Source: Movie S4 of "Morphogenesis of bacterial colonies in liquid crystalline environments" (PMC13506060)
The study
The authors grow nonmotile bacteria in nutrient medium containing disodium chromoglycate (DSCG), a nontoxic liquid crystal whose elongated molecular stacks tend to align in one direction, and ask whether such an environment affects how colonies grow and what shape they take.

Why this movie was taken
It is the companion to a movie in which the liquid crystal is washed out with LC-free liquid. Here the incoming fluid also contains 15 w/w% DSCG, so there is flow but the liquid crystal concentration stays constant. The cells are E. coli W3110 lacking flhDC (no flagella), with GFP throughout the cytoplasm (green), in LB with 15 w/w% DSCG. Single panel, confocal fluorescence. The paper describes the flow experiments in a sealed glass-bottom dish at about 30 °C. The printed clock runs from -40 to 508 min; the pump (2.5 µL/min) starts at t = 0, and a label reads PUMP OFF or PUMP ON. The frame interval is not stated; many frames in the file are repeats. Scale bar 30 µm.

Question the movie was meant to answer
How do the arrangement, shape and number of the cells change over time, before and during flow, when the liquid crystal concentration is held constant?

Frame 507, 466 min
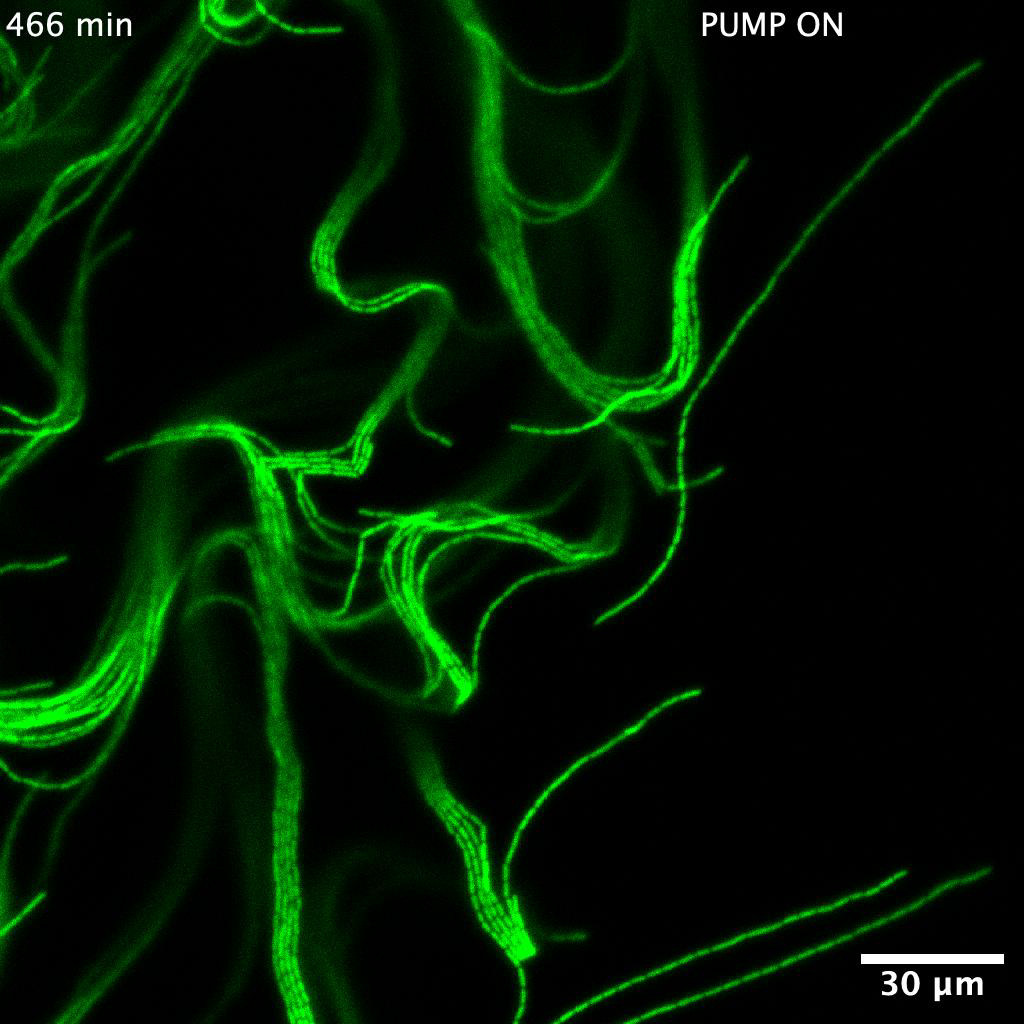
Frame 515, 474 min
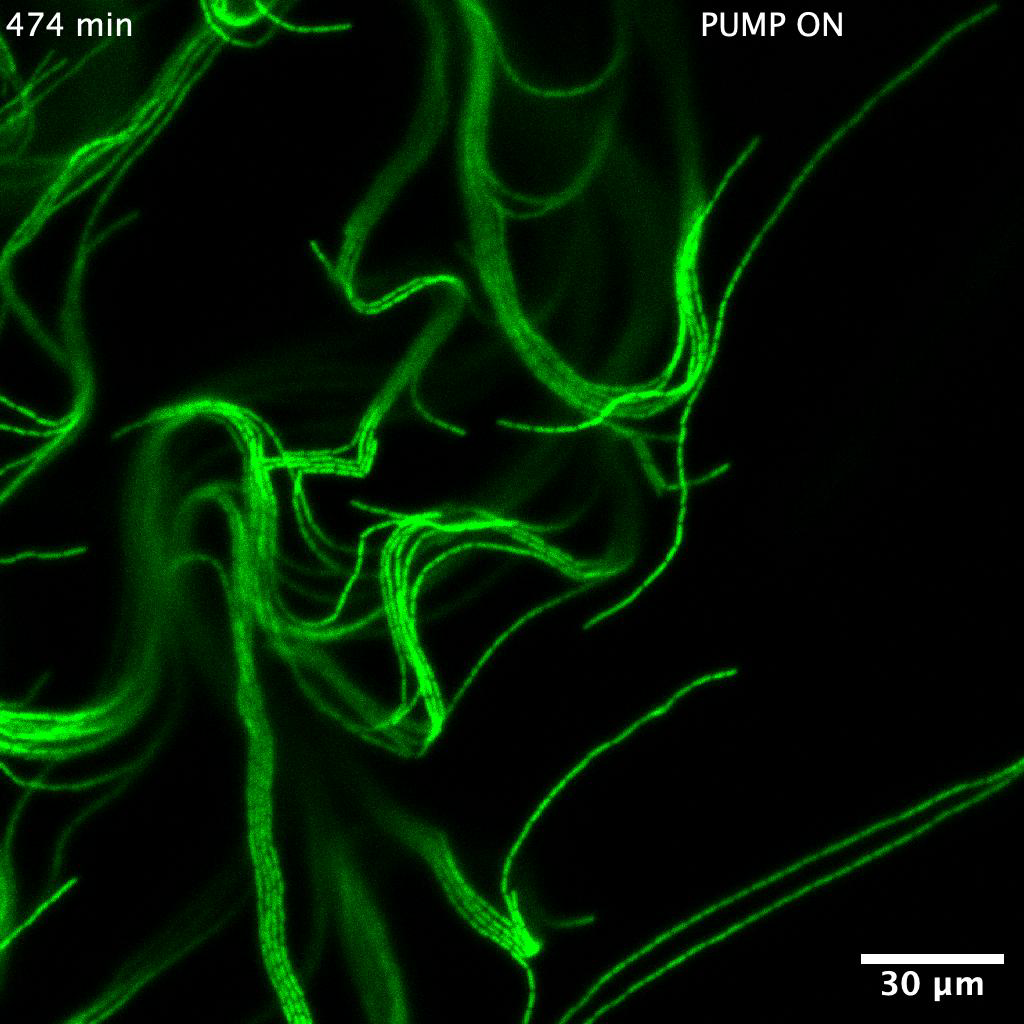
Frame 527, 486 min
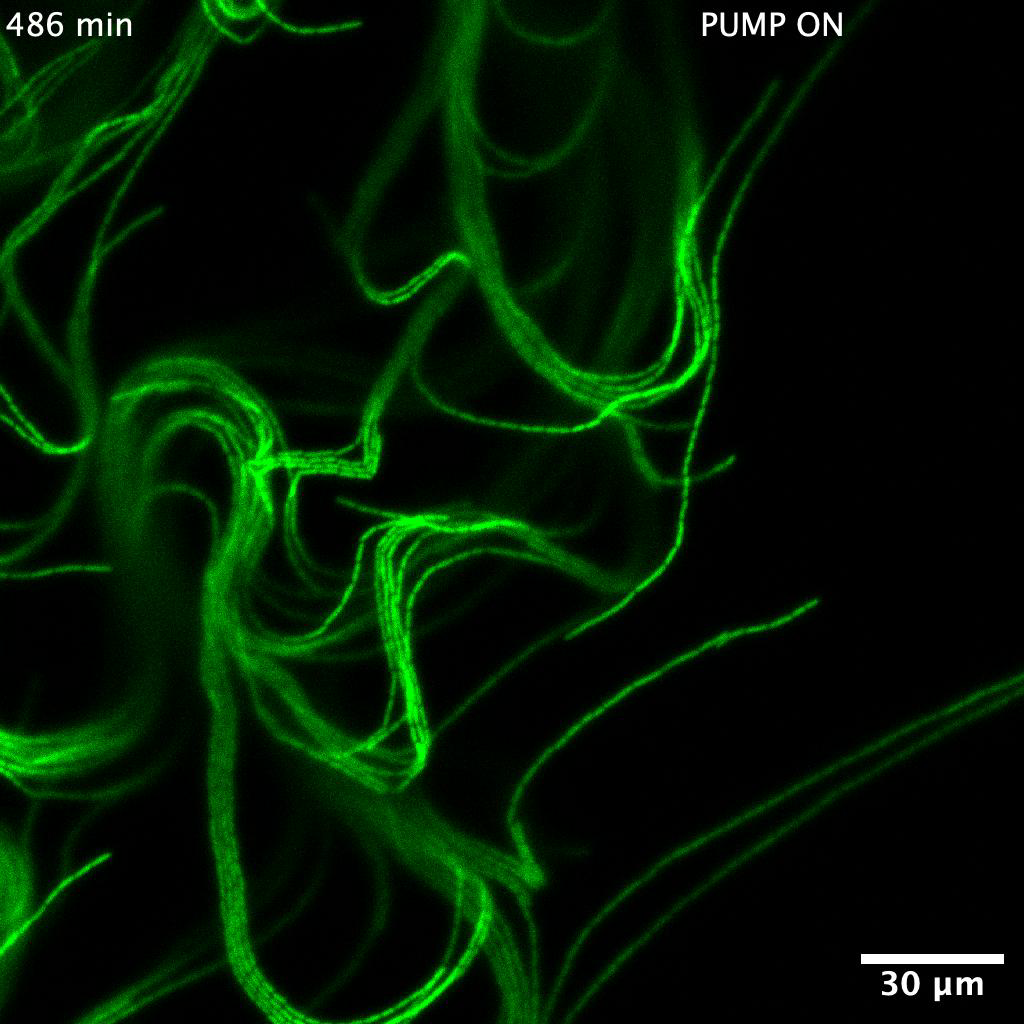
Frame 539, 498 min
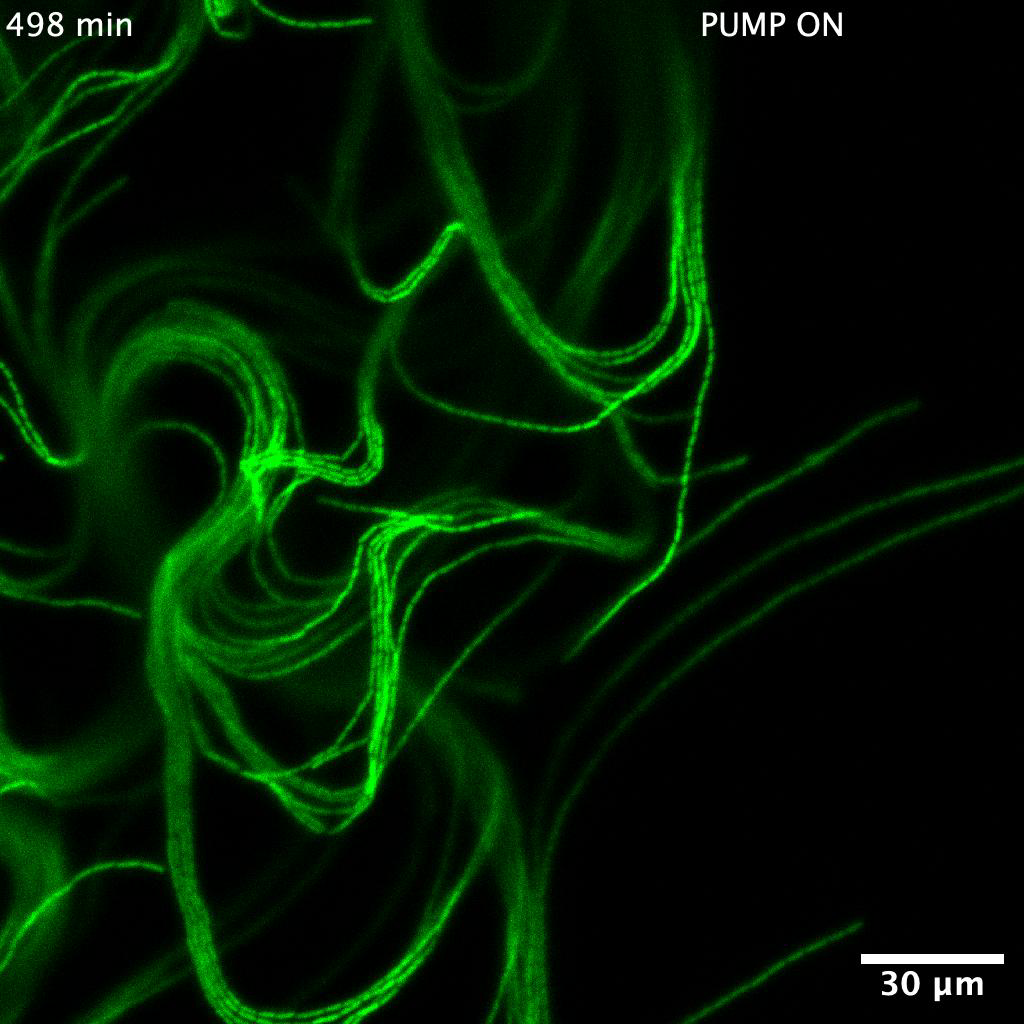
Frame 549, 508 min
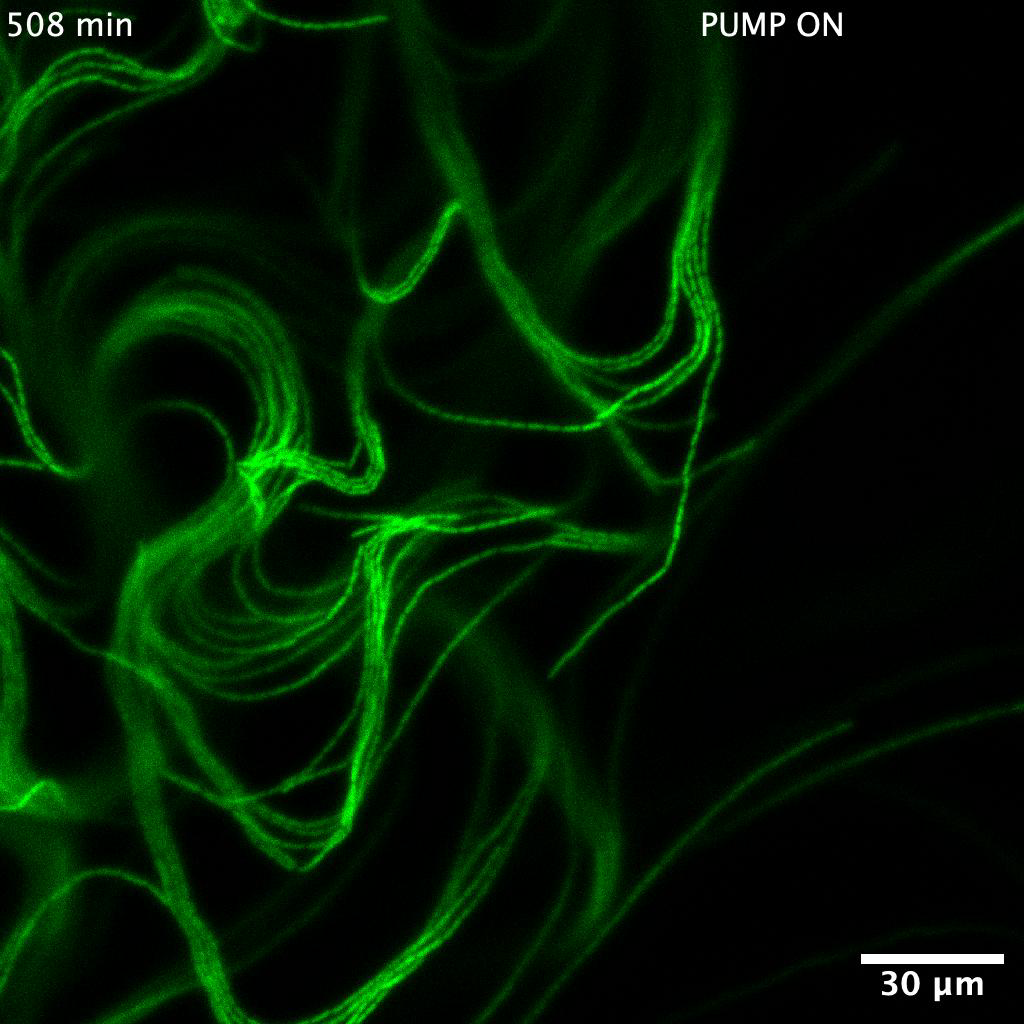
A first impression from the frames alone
Two free chain ends from different bundles meet and afterwards behave as one continuous chain. Seen: two free ends face each other at 474-476 min with a gap of several µm. By about 484-486 min the gap is gone, and one smooth single-file strand bridges the two bundles to 508 min without a visible kink, side-by-side overlap or re-separation. Elsewhere in this movie, separated ends usually slide past each other. Inference: liquid crystal elasticity or depletion may join non-sister poles end to end, so chains could anneal as well as break, like living polymers. Continuity would then not prove lineage, and chaining would not require incomplete separation of sisters. A short overlap or crossing at slightly different heights is still possible.

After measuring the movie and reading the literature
Two separate bacterial chains meet tip to tip
In one event in one movie, the growing ends of two bacterial chains from different bundles came into line in a liquid crystal, closed their gap within a minute, and then moved as one single-file strand for at least 25 minutes.

This rests on one event. It was not seen again in two other liquid crystal movies, and no test of adhesion, height or lineage is possible with these data.

The observation itself holds. Two free tips, belonging to chains from different bundles, grow toward each other; the gap shrinks from 10.7 µm at frame 508 to 1.67 µm at frame 524. One minute later it is gone, and it does not reopen before the movie ends. At that step the left strand moves about 1.4 µm sideways into line while the right strand moves about 1 px, which rules out drift. The clock and frame differences are continuous.

Could one chain simply pass over the other? Lengths from each tip to its nearest cell boundary add to about 36 px just before contact; boundary to boundary is 38-40 px just after and 45 px later. No length disappears into an overlap, and no point on the path becomes brighter. The left chain, advancing at 0.21 µm/min, reverses on contact and retreats at 0.40 µm/min. Abutting tips that transmit compression fit best.

Some measurements are less kind. The joint looks like any other cell boundary, so its tracked position depends on where tracking began. The left end segment did not lengthen after contact, though it was not lengthening before either. The two tracking methods disagree on whether the right chain slowed. Overlap shorter than about 1 µm cannot be resolved.

The ends are not halves of a fresh visible break: the right one arose when a hairpin split at frames 460-461 and the left one emerged from another bundle about 18 min later. Deeper kinship is unknown.

Cause is untested. The last closure was faster than the approach and the joint stayed straight, which hints at attraction. But the joint was only ever compressed, and growth with alignment by the nematic could do the same. Elastic, depletion and adhesive forces cannot be told apart.

A strict search gave six hits late in this movie, of which only this one is real, none in part of S3, and two false hits in S2. That null is weak.

The general idea is largely in the source paper: cells in chains are unattached, and nonproliferating cells assemble end to end. Cable bacteria filaments also touch tip to tip, and simulations show attraction along the director. What remains is a small addition: growing chains can join and then push on one another. A two-colour mix, z-stacks and pulling would decide whether it is true annealing.

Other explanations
1. Butting together by growth, kept in line by the nematic, no attraction (about 40%). For: both tips were growing together and the joint is compressed. Against: final acceleration and straight, stable joint. Not excluded.
2. Crossing or overlap at different heights (about 8%). For: one confocal plane; left segment did not lengthen after contact. Against: it was not lengthening before either; no length lost at contact; no brighter point on the path; left chain reverses at contact.
3. The left chain reversed for an unrelated reason, e.g. its bundle moved, with coincident alignment (about 5%). For: bundles here move continually. Against: reversal coincides with gap closure to the frame.
4. Drift, focus jump or splice (under 3%). Against: the right strand moved about 1 px while the left moved almost 7; continuous clock and frame differences.
5. Reunion of two halves of a broken chain (about 5%). Against: ends appeared about 18 min apart at different bundles. Deeper ancestry unknown.
6. Pole adhesion as a contributor: possible, cannot be separated; the source invokes surface adhesion for side-by-side aggregates after washout.

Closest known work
Nearest: PMC13506060 (source, opened). Same: end-to-end assembly of unattached E. coli in nematic DSCG. Left as new: one watched event in which two growing chains join and then move together under load.
PMC12449579 (opened): separate cable bacteria filaments touch end to end and part again (minutes 9 to 23 in one case). Differs: motile filaments, no liquid crystal, extracellular polymer trails proposed as guide.
PMC7391704 (opened): simulated disks in nematic needles chain along the director by short-range depletion attraction. Candidate force only.
PMC6533293 (search entry only, not opened): buckling of chaining B. subtilis.
From memory, unchecked lead: motile Proteus assembling end to end in DSCG, possibly the nearest precedent.

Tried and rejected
An isolated chain near the U's right limb was examined first and is not the described event. A loose search gave 630 mostly spurious hits and was replaced by a strict one. A second encounter at frames 458-480 is not a joining: a tip meets a hairpin bend, the hairpin splits, and the incoming chain later runs alongside its neighbour. It was not a tip facing a tip, so it does not give a failure rate. The junction brightness ratio of 0.86 was dropped as proof because it is selected at a minimum. Left-boundary positions after about frame 541 were dropped because the tracker reached the window edge.

